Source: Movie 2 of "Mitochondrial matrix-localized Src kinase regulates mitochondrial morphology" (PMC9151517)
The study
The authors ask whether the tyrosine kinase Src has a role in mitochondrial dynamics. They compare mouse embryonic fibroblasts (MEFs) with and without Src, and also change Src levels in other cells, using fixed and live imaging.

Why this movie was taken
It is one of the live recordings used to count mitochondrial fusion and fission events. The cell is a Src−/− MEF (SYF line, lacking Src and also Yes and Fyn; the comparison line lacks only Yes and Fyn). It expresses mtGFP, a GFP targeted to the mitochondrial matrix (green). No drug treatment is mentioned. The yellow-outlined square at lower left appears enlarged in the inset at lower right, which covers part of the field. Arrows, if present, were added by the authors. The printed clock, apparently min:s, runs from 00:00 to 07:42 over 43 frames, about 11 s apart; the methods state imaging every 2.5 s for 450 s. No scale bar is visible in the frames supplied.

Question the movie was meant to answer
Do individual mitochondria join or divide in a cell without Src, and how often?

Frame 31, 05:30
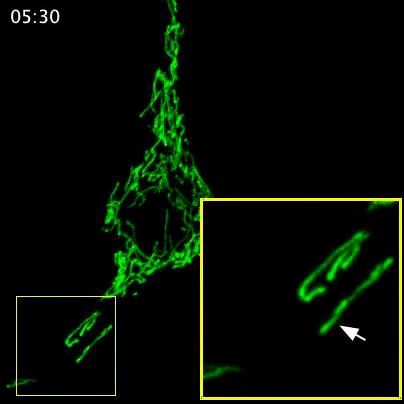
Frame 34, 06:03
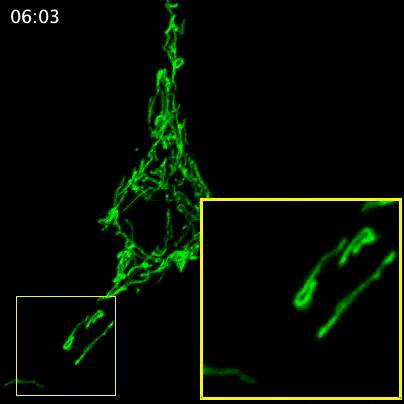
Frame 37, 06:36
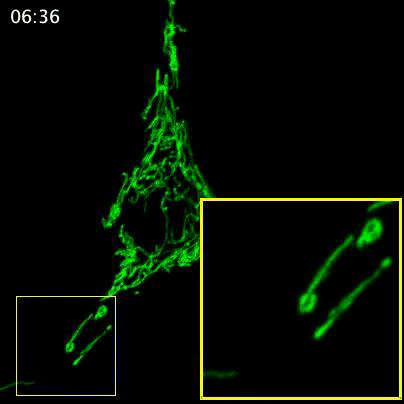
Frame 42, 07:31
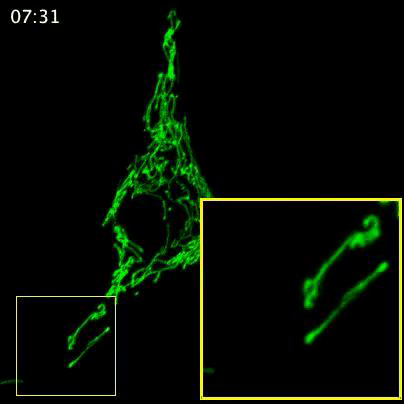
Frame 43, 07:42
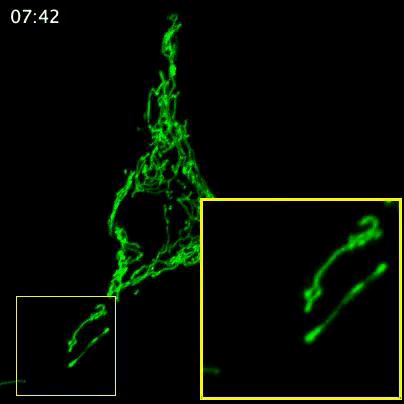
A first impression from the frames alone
A matrix swelling appears to travel along the rejoined mitochondrion while both ends stay nearly in place. Seen: by eye on the close-ups, the thicker, brighter mid-tubule stretch lies about a third of the way from the outer tip at 06:03-06:14, near 0.4-0.45 at 06:36-06:47, about half way at 07:09, and around 0.6 at 07:31-07:42. The tubule's length and ends change little. The notes treat the step, the softened kink and the later bead as separate features; together they could be one bulge moving inward. Inference: this could be a peristaltic matrix bulge pushed by a moving actin, ER or tension wave, cargo or a nucleoid cluster in the lumen, or the overlap zone of two units that never fused. The last reading would overturn the best fusion call, so it matters either way. The sideways step at 06:36-06:47 keeps overlap alive, and the 06:58 position does not fit perfectly steady travel.

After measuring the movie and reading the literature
Thick patch on mitochondrion does not travel steadily
In one mitochondrion a thick patch does change place, but it spreads outward and then reappears further in, as expected of two overlapping mitochondria or of one tube that shortens and lengthens, and not as one bulge travelling steadily.

The deciding test cannot be run: with only a matrix label, and Methods that describe scoring in max projections, this movie cannot prove whether the thick stretch is one tube or two. The case is one tubule in one cell.

A thick patch is really there, in 8 of 10 frames of the window at a width above 2.8 px, against about 2.0-2.6 in most thin stretches. Similar widths also occur near the inner end in frames 31-33, so thickness alone is not special. Total signal stays at 84-89k, so fading does not make it.

It does not travel steadily. The interior peak stays at 58-61 px for four frames, the thick zone then extends outward to 35 px, frame 40 has two peaks at 52 and 77, and the last three frames sit at 81-84. Signal in the inner part falls from 46.0k to 26.8k and returns to 42.2k. The ends move too, and length varies from 106 to 118 px.

Two ordinary readings remain. The first, about 47%, is two units side by side. In frames 34-38 the inner tip moves 15 px while its distance to the outer edge of the zone stays 82-85 px, and the outer counterpart stays 48-56 px. Frame 38 has a sideways step and fits two lines up to 5.3 px apart; a certain pair in the same box gives similar values. But this fails outside those five frames: over 8 frames tip and edge do not correlate (0.40, p=0.33), and the implied inner unit runs from 84 down to 55 px while the outer grows to 78.

The second, about 40%, is one fused tube that thickens when short and beads when long. Zone length does fall with tubule length (-0.75, p=0.03, n=8), but overlap predicts that too. A travelling or hopping bulge is about 10%.

The paper does not describe the feature; Figure 2d plots only counts. The fusion arrow marks the outer joint, so the authors' call is not overturned; fusion at the inner joint is unproven. The nearest opened paper reports spontaneous matrix bulging at conserved sites, and a pearling review would leave a single swelling indeterminate. Three other movies gave no comparable tubule. Cause is untested.

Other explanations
(a) One fused tubule that shortens and thickens, then lengthens and beads (about 0.40). For: zone length falls as total length rises (rho -0.75, p=0.03, n=8 frames), total signal is conserved, a continuous line is seen, and f43 ends as a narrow bead between thin connectors. Overlap predicts the same correlation, so it does not separate them. Against: the f38 sideways step and double-line fit; the constant end-to-edge lengths in f34-38.

(b) One bulge travelling inward (about 0.10, counting a jump from site to site). For: net shift from about 59 to 81. Against: stationary for four frames, outward extension, two peaks at f40.

(c) Luminal cargo or nucleoids (about 0.03 as a separate cause): untestable without a DNA label.

(d) Fading, focus or display scaling: not supported, since the total is steady. Compression cannot explain the large shifts, though it limits fine width.

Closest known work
Nearest: PMC5472732 (opened, passages read). Spontaneous, reversible constriction and bulging of the matrix compartment in long mitochondria, by kymograph, with conserved bulge sites. Same: matrix label, transient focal bulges. Different: neurons and other lines, no shift of site after a joining. What would be left as new is only the apparent change of site, and that is unproven here.

PMC13627768 (opened, passages): pearling review; a lone focal swelling without periodicity or continuity data counts as swelling or indeterminate.

PMC10998583 (opened, passages): thin tubules pulled from bulky bodies, extending, retracting or dividing; no travelling bulge in the passages read.

PMC7478960 (opened, passages): nucleoids carried with kinesin-driven tubules; a lead only.

PMC3359327 (opened, passages): sequences of fusion and fission in MEF and HeLa; repeated joining is ordinary.

PMC3981180 (not opened; abstract opening): flashes spread between contiguous mitochondria without matrix exchange.

All ten searches gave no titled report of one swelling travelling along a mitochondrion; the search covers titles and abstracts only.

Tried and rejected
Length-fraction kymograph: tip motion blurs position, so a fixed axis replaced it. Target half of the two-line fit in a check: the neighbouring looped mitochondrion pulled the axis from f37, so it was discarded and redone. Splitting mass at the dimmest point: the minimum jumps between sites, so it does not show that the two units kept their mass. Fixed-length sliding across all frames: rejected by; it holds only in f34-38. Steady inward travel: rejected by checks. Brightness additivity was not used as proof.

